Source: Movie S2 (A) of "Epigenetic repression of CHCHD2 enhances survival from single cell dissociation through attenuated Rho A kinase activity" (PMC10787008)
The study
The authors use human embryonic stem cells (H9 line) to ask what the mitochondrial protein CHCHD2 does during routine culture. They compare wild-type cells with a CRISPR/Cas9 CHCHD2 knockout made from early-passage H9 cells, looking at growth, differentiation and responses to stresses such as drugs and single-cell dissociation.

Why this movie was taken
It is one of a pair of live recordings, wild type and knockout, made to follow cell growth. From the file order this one should be the wild type (A), but no label in the frames confirms it. No drug treatment is stated for this pair. The images are transmitted-light (bright-field) with no fluorescent marker, in a single panel. The cells are routinely grown feeder-free on a Matrigel coating. The related growth curve covers 72 h, but the movie's own duration, frame interval and scale are not given, and no clock or scale bar is visible in the first and last frames.

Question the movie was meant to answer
How do the cells and the area they cover change over time under these culture conditions?

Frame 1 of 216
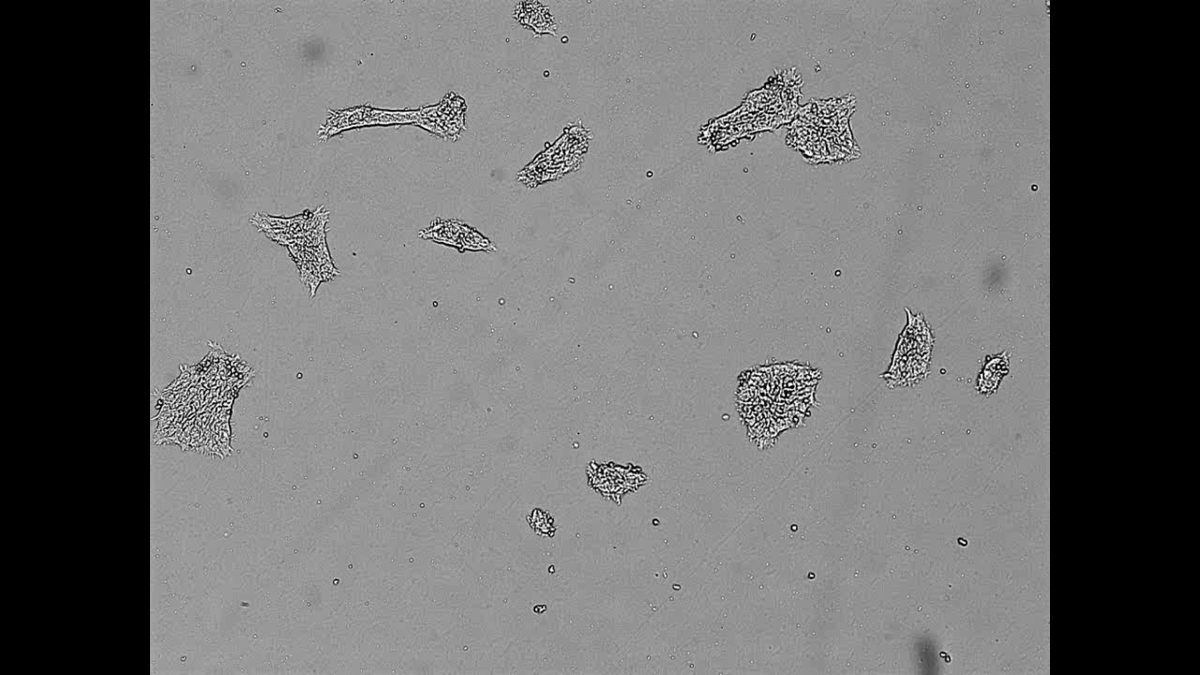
These are human embryonic stem cells, an epithelial-like pluripotent type that survives best in contact with its neighbours. In such cultures generally, E-cadherin junctions bind the cells into flat colonies, integrins grip the laminin-rich Matrigel, and actomyosin tension balances spreading at the colony margin against cohesion within. Colonies enlarge by division and spreading, while isolated cells often die from myosin hyperactivation. Mitochondria support this growth, and CHCHD2 is a mitochondrial protein; this recording, probably the wild type, should provide the baseline for the knockout: how fast cells multiply and cover the substrate.

At the start the cells have already attached as about a dozen separate colonies, so they were probably passaged as clumps and given time to settle. Their margins bear fine, spiky protrusions, the mark of edge cells gripping and probing the matrix. Several colonies are stretched, one into a dumbbell with a thin cellular bridge and others with concave sides between anchored corners, which suggests contractile tension pulling between adhesion sites. Two colonies already touch and may fuse. Small round bodies on colony edges and on the bare matrix are probably dead or unattached cells and fragments, though some edge cells could be rounded for mitosis. Most of the matrix is still empty, so space does not yet limit growth.

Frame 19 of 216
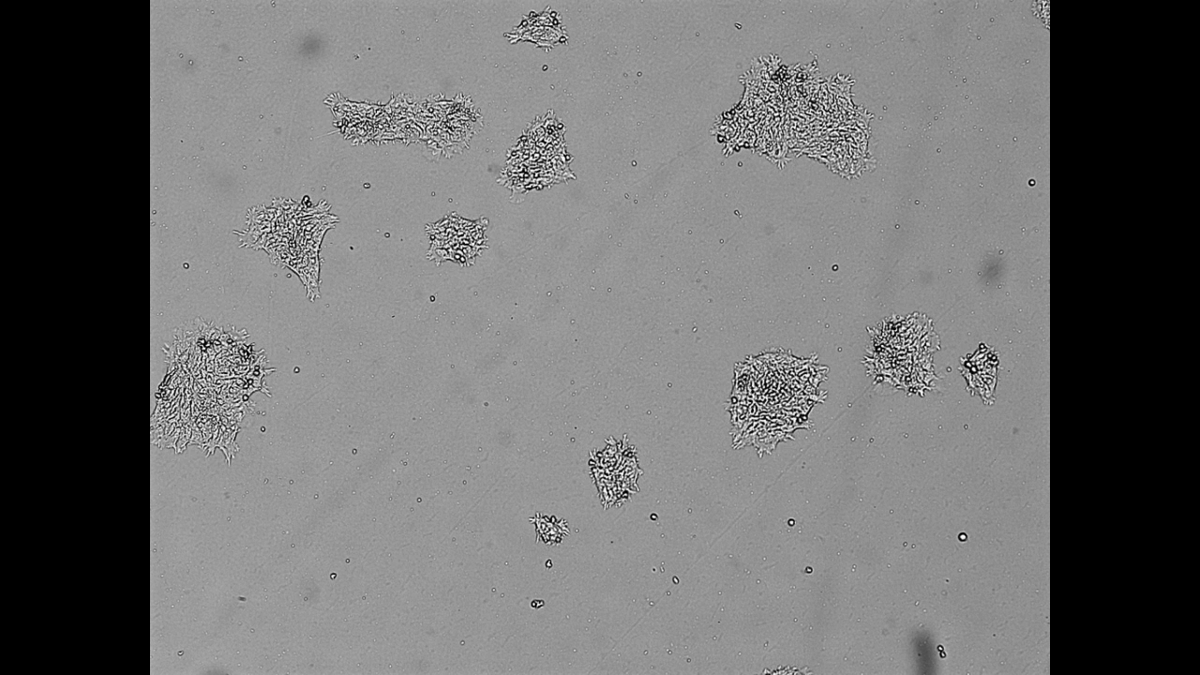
The colonies are relaxing from stretched outlines into broader, more compact sheets while gaining ground on the matrix. The spindle-shaped colony shortens and widens, and the dumbbell's thin bridge broadens until the colony is nearly a uniform band, with little loss of length, so its cells spread sideways rather than simply being reeled in. Edge cells probably drive this by actin-based protrusion, consistent with the spikier margins, while cohesion and junctional tension inside each colony favour rounder shapes. The triangular colony fills out on one side but keeps a tapered, probably still anchored, corner.

The two touching colonies fuse as their contact widens and the notch between them fills, probably as cells crawl in and build new cadherin junctions. Some of the gain in covered area, from about 10% to about 14% of the field, therefore reflects spreading, and division cannot be separated from it here. Round bodies now dot many colonies; they could be mitotic cells or dying cells being extruded. Reshaping is already under way at the first change of recorded image; frames between changes repeat the same picture, so stillness there is not a pause by the cells.

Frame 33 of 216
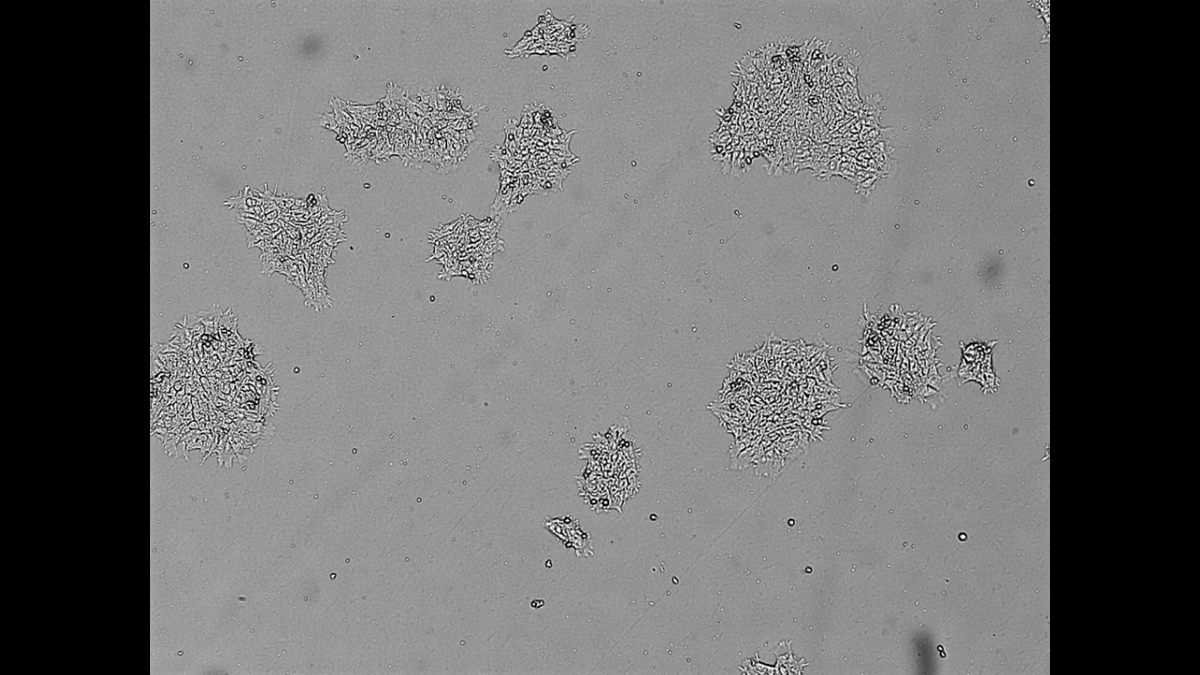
The colonies now advance outward along most of their margins, flattening as they go. The rounded colony and the large fused one gain matrix on several sides, and their dense, high-contrast interiors open into more clearly resolved cells, so much of the gain probably comes from cells thinning and spreading, with an unresolved share from division. Faint, thin sheets beyond the spiky edges are probably actin-driven lamellipodia. Covered area grows by more than a third over these frames. The triangular colony's concave side fills in, as protrusion there outpaces inward tension.

Two neighbouring colonies bridge their gap: the larger pushes out a tapered tail, the smaller extends a corner, and they meet through a narrow neck, probably beginning a new fusion.

The smallest isolated cluster also gains area, but only by about a fifth, while changing shape and shifting position, perhaps because few cells resist contraction poorly; a somewhat larger cluster near it grows nearly as fast as the big colonies. Loose round bodies on the matrix stay put and never spread, supporting dead cells or debris.

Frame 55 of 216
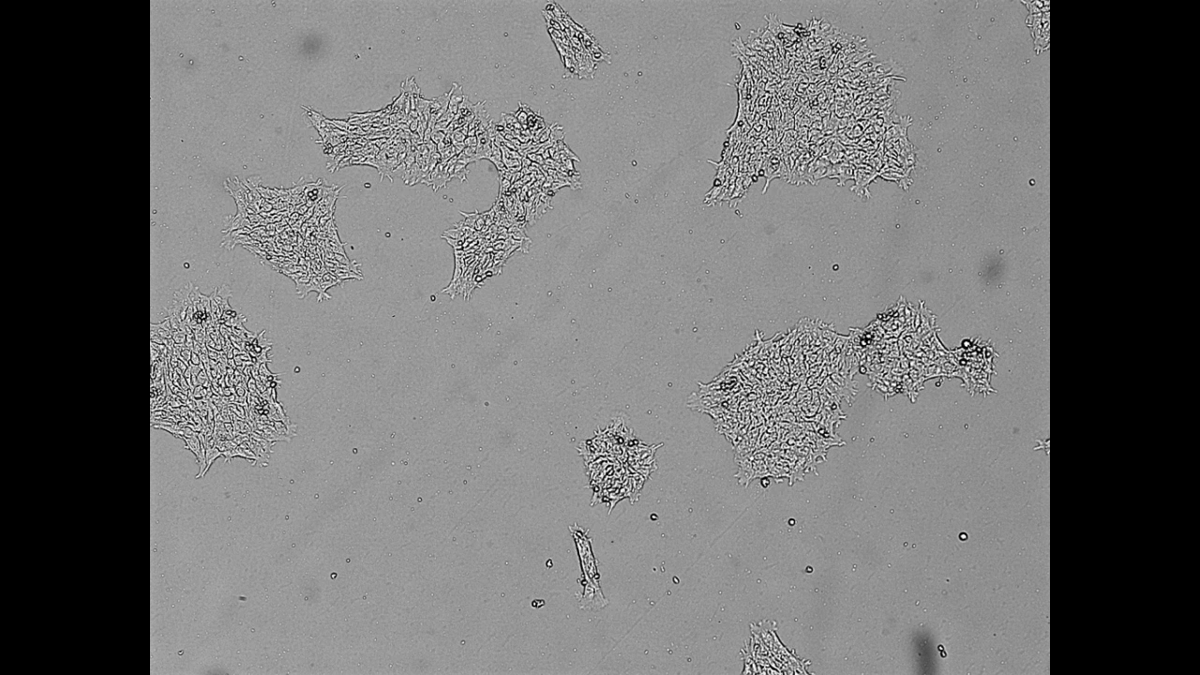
Colony fusion now dominates the reshaping, turning separate islands into connected sheets. The earlier neck between two colonies widens into a broad cellular bridge, and midway through the interval the band-shaped colony also reaches the upper one, joining all three into a C-shaped sheet. Elsewhere, the rounded colony, its neighbour and a small cluster link into a chain. Cells at these contacts probably build cadherin junctions, then crowd into the necks. Fusion itself adds little area, though the large colonies also keep gaining matrix.

Smooth, concave margins appear inside the C and along several colony sides, spanning spiky corners. This probably reflects actomyosin tension along the edge between strong adhesion sites. In the formerly triangular colony, now four-cornered, interior cells look elongated and partly aligned, consistent with tension spreading across the sheet.

The smallest isolated cluster draws out into a thin spindle and turns, and the cluster near the upper edge also elongates and shifts. These few-celled groups are therefore motile, and contraction alone does not explain their behaviour.

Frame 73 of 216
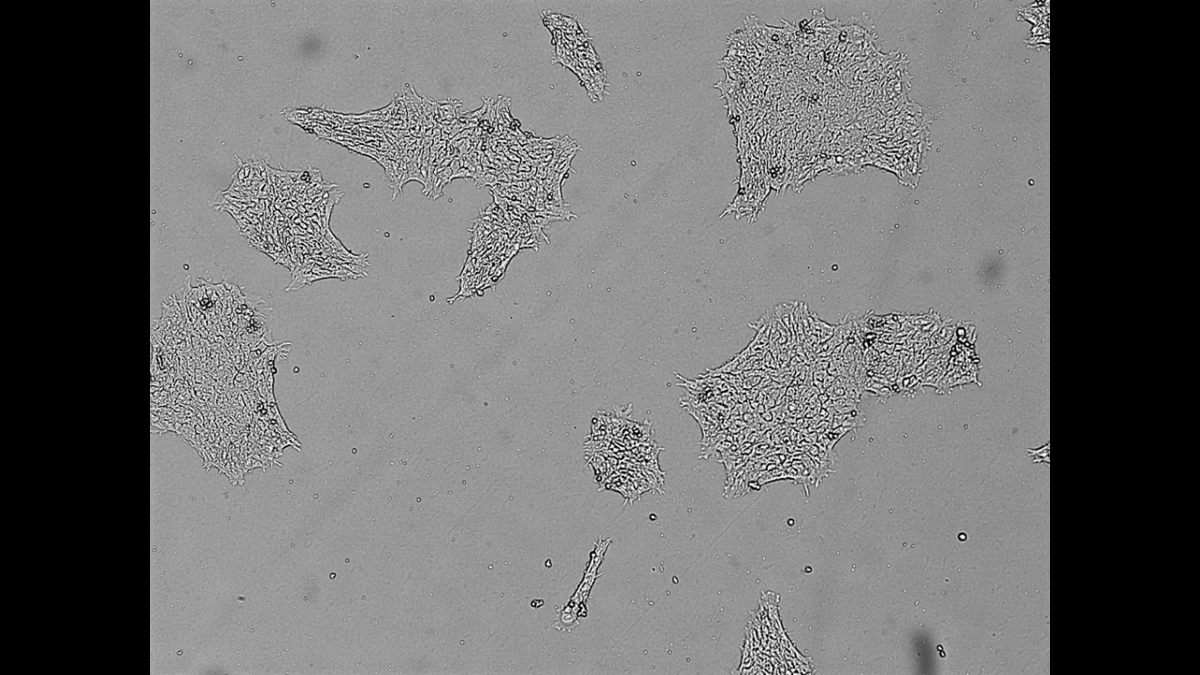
The colonies are consolidating their fusions while mechanical tension pulls their free edges into corners and arcs. In the three-colony chain, the small end cluster merges into its neighbour until the two form one compact block, and the neck to the rounded colony thickens. Because the chain's far end pulls in slightly, cohesion and contraction probably drive this merger more than outward spreading.

In the C-shaped sheet, cells thicken the join and partly fill the hollow, while both arms taper, one extending over fresh matrix. Corner cells probably lead by protrusion, while actomyosin along the margins bends the edges inward: the four-cornered colony and the large left one become more concave beside lengthening corners. The largest colony still gains ground on its flanks.

The spindle-shaped cluster swings to the opposite tilt while gaining modestly in area, roughly in step with the larger colonies, so it is motile and still spreading or growing. Some groups of round bodies persist on the left colony throughout, favouring retained dead cells over mitotic ones there.

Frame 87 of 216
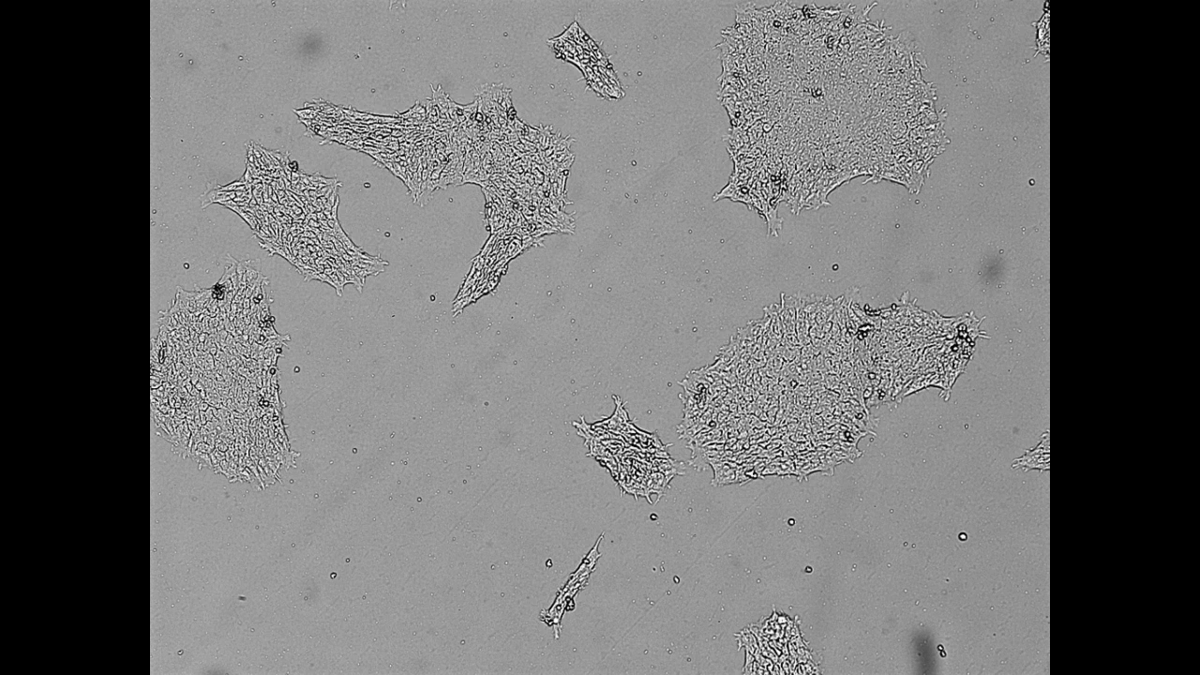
Tension-shaped edges now prove reversible: in the larger colonies, spreading overtakes contraction. The left colony's deep concave flank straightens as cells fill it, and the main block of the fused chain fills its upper hollow and rounds out. Cells also fill the notches at its junction, making the chain more continuous. The largest colony keeps gaining matrix, while its centre becomes finer-textured and lower in contrast, probably a flatter, more cohesive epithelial sheet, though division may contribute.

Contraction still shapes the narrower groups. The four-cornered colony sharpens its corners, and the C-shaped sheet blunts and slightly withdraws one arm while the other narrows and extends. Late in the interval, the colony at the lower edge loses its pointed tip, leaving a blunt end with rounded, bright cells; an anchor probably released and the tip recoiled.

The formerly rounded small cluster becomes angular and extends a corner almost to the fused chain, showing how motility can bring islands together.

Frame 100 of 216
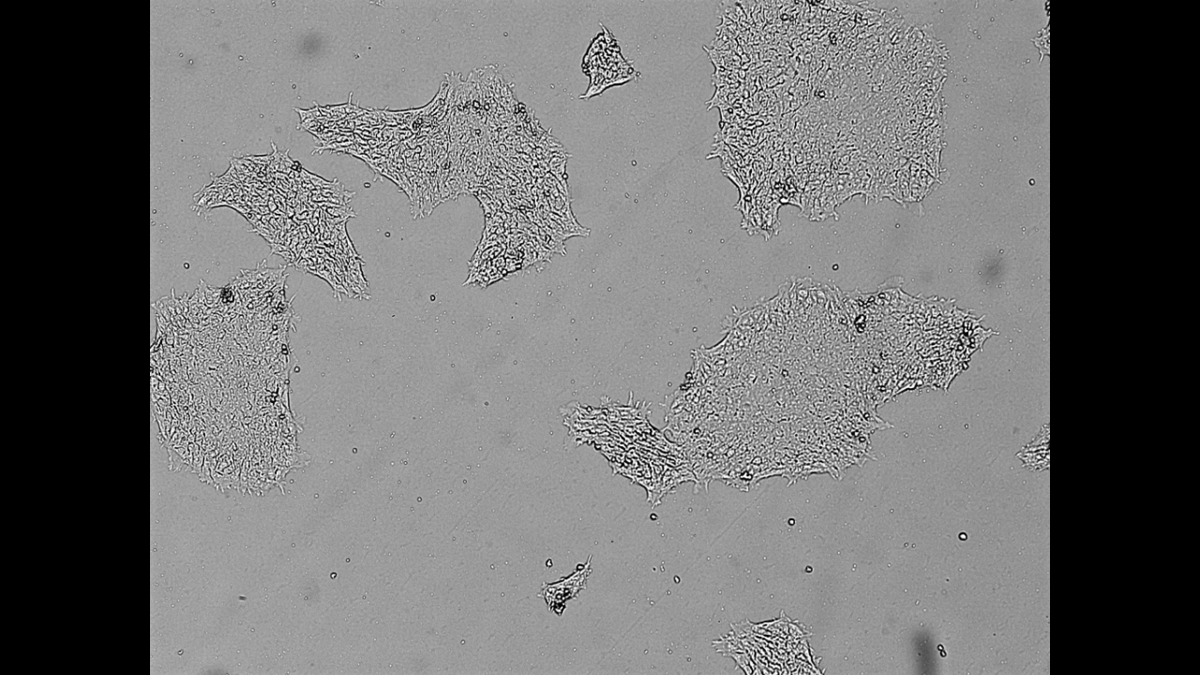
The wandering cluster now joins the fused chain: its corner touches early in the interval, and the contact then widens into a broad neck. Its cells line up along the axis toward the join, probably because the new junctions pull against anchors at the far end. Cell movement thus continues to merge islands before division closes the gaps.

Elsewhere, narrow extensions are reabsorbed. The C-shaped sheet's lower arm withdraws its tip and becomes short and broad, while the four-cornered colony fills the hollow between its upper corners and narrows into a bent band. At the lower edge, the recoiled colony spreads wider and its bright rounded cells are no longer evident, so that rounding was probably transient.

The left colony and main chain block develop the fine, low-contrast interior seen earlier in the largest colony, consistent with flatter, tighter epithelial packing. The isolated spindle-shaped cluster instead shortens sharply beside its round bodies, probably by contraction, with possible cell loss.

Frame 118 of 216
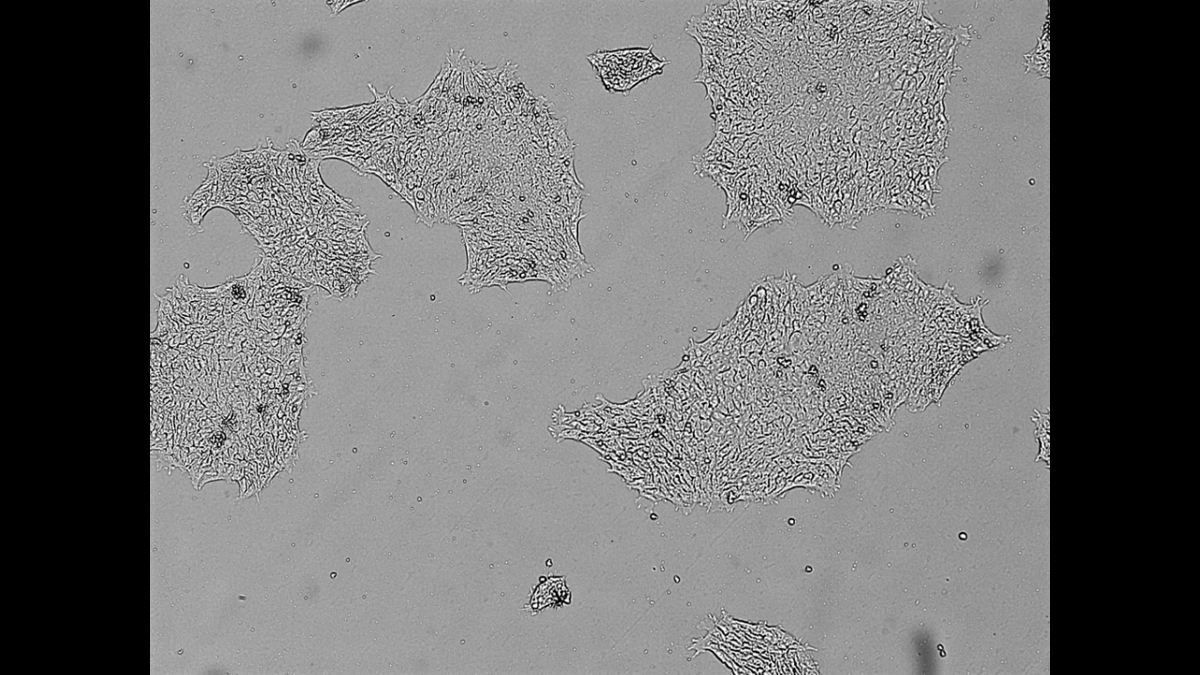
Fusion now links the left colony, the bent band and the C-shaped sheet into one continuous group. The left colony's upper corner meets the band first, and their narrow contact soon broadens into a wide cellular neck. Late in the interval, the C-shaped sheet's tapered arm touches the band's upper corner through a thin bridge that thickens, leaving a smooth, probably tensioned arc beside it. In the chain, the recently joined cluster loses its visible boundary and becomes a tapered lobe.

The fine interior texture proves reversible, so the earlier reading of progressively tighter packing was too simple: cells in the left colony and chain become more sharply outlined, while the C-shaped sheet's centre becomes finer. These opposite changes argue against focus drift alone and suggest cells shifting between flatter and more contracted states. New clumps of dark round bodies on the left colony are probably dying, extruded cells.

The upper isolated cluster rounds, then stretches along a new axis, while the lower one compacts, both without clear growth.

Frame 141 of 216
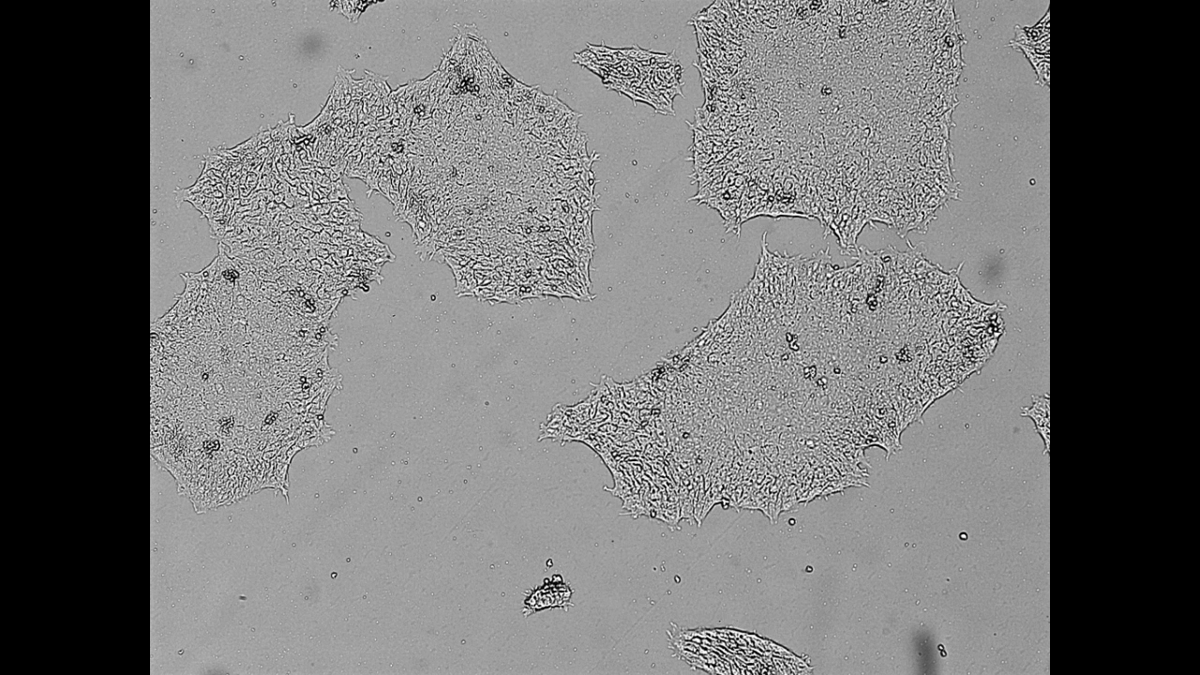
The large colonies are sorting into a smooth centre and a coarser rim while their joins become continuous tissue. The thin bridge between the C-shaped sheet and the band broadens into a wide neck, the band's outer hollow fills, and the cleft beside the join narrows as its sides converge, probably through crawling and new junctions. Interiors of the left colony, C-shaped sheet, chain and largest colony become fine and low in contrast, whereas rims and small clusters keep distinct, often elongated cells. This points to tighter central packing and more tension-bearing, motile edges, though colony height and focus could contribute.

The largest colony and the chain almost close their gap: a tapered corner reaches the chain's edge, beside a smooth, probably tensioned arc, but junction formation is not clear. The chain's pointed far tip blunts late on, likely after an anchor releases.

The upper isolated cluster now clearly gains area, so small groups can expand; the lower one elongates but stays small beside its round bodies.

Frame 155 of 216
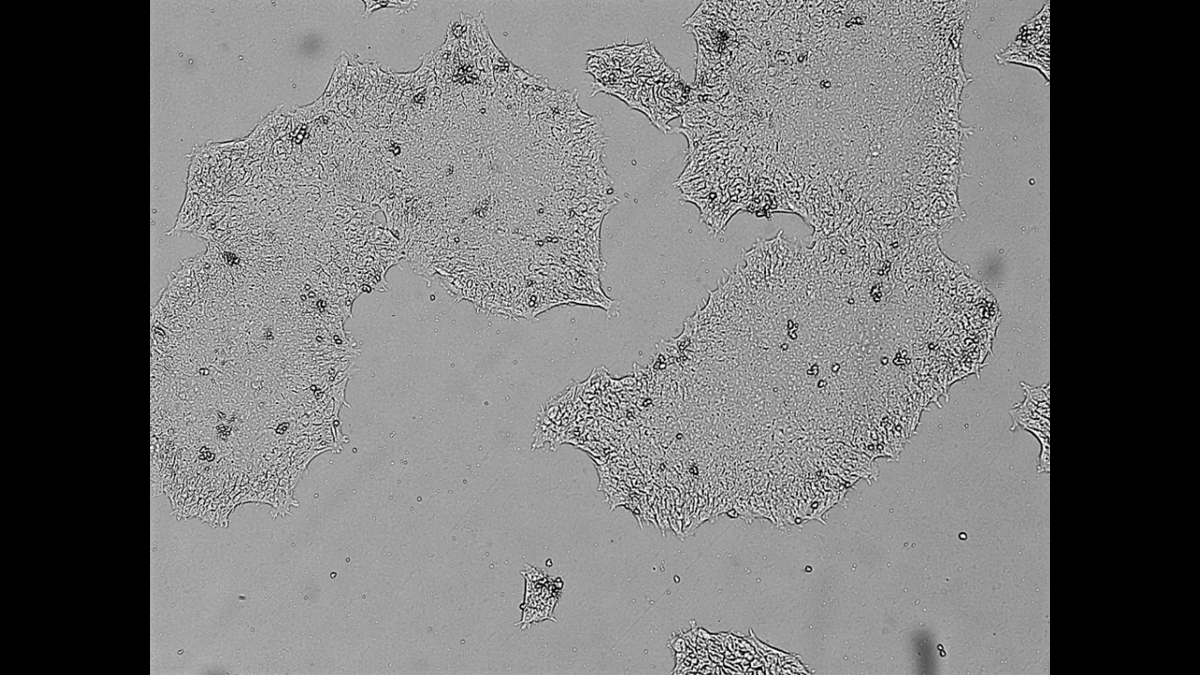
The sheets now seal the gaps between them. Between the C-shaped sheet and the band, the cleft closes to a small residual hole partway along its former length, so the two sides met near the opening as well as from the inner end. Protrusions from facing cells probably bridged it, with new junctions and edge contraction drawing it shut. Across the seam, cell outlines soften into the fine texture of the colony centres, consistent with former rim cells settling into a packed sheet once they lose their free edge.

The largest colony and the chain, whose junction was unclear before, are now plainly fused through a broad neck, beside one surviving arc. The upper isolated cluster also joins the largest colony, and cells there look coarser and more outlined, perhaps under tension from the new contact. The lower cluster re-spreads into four anchored corners, gaining about a quarter in area, so its compaction was not simply decline.

Only one new image is recorded in this interval, so all these closures appear at once: their order and true speed are unknown, and the sudden jump is not evidence of a burst in the cells.

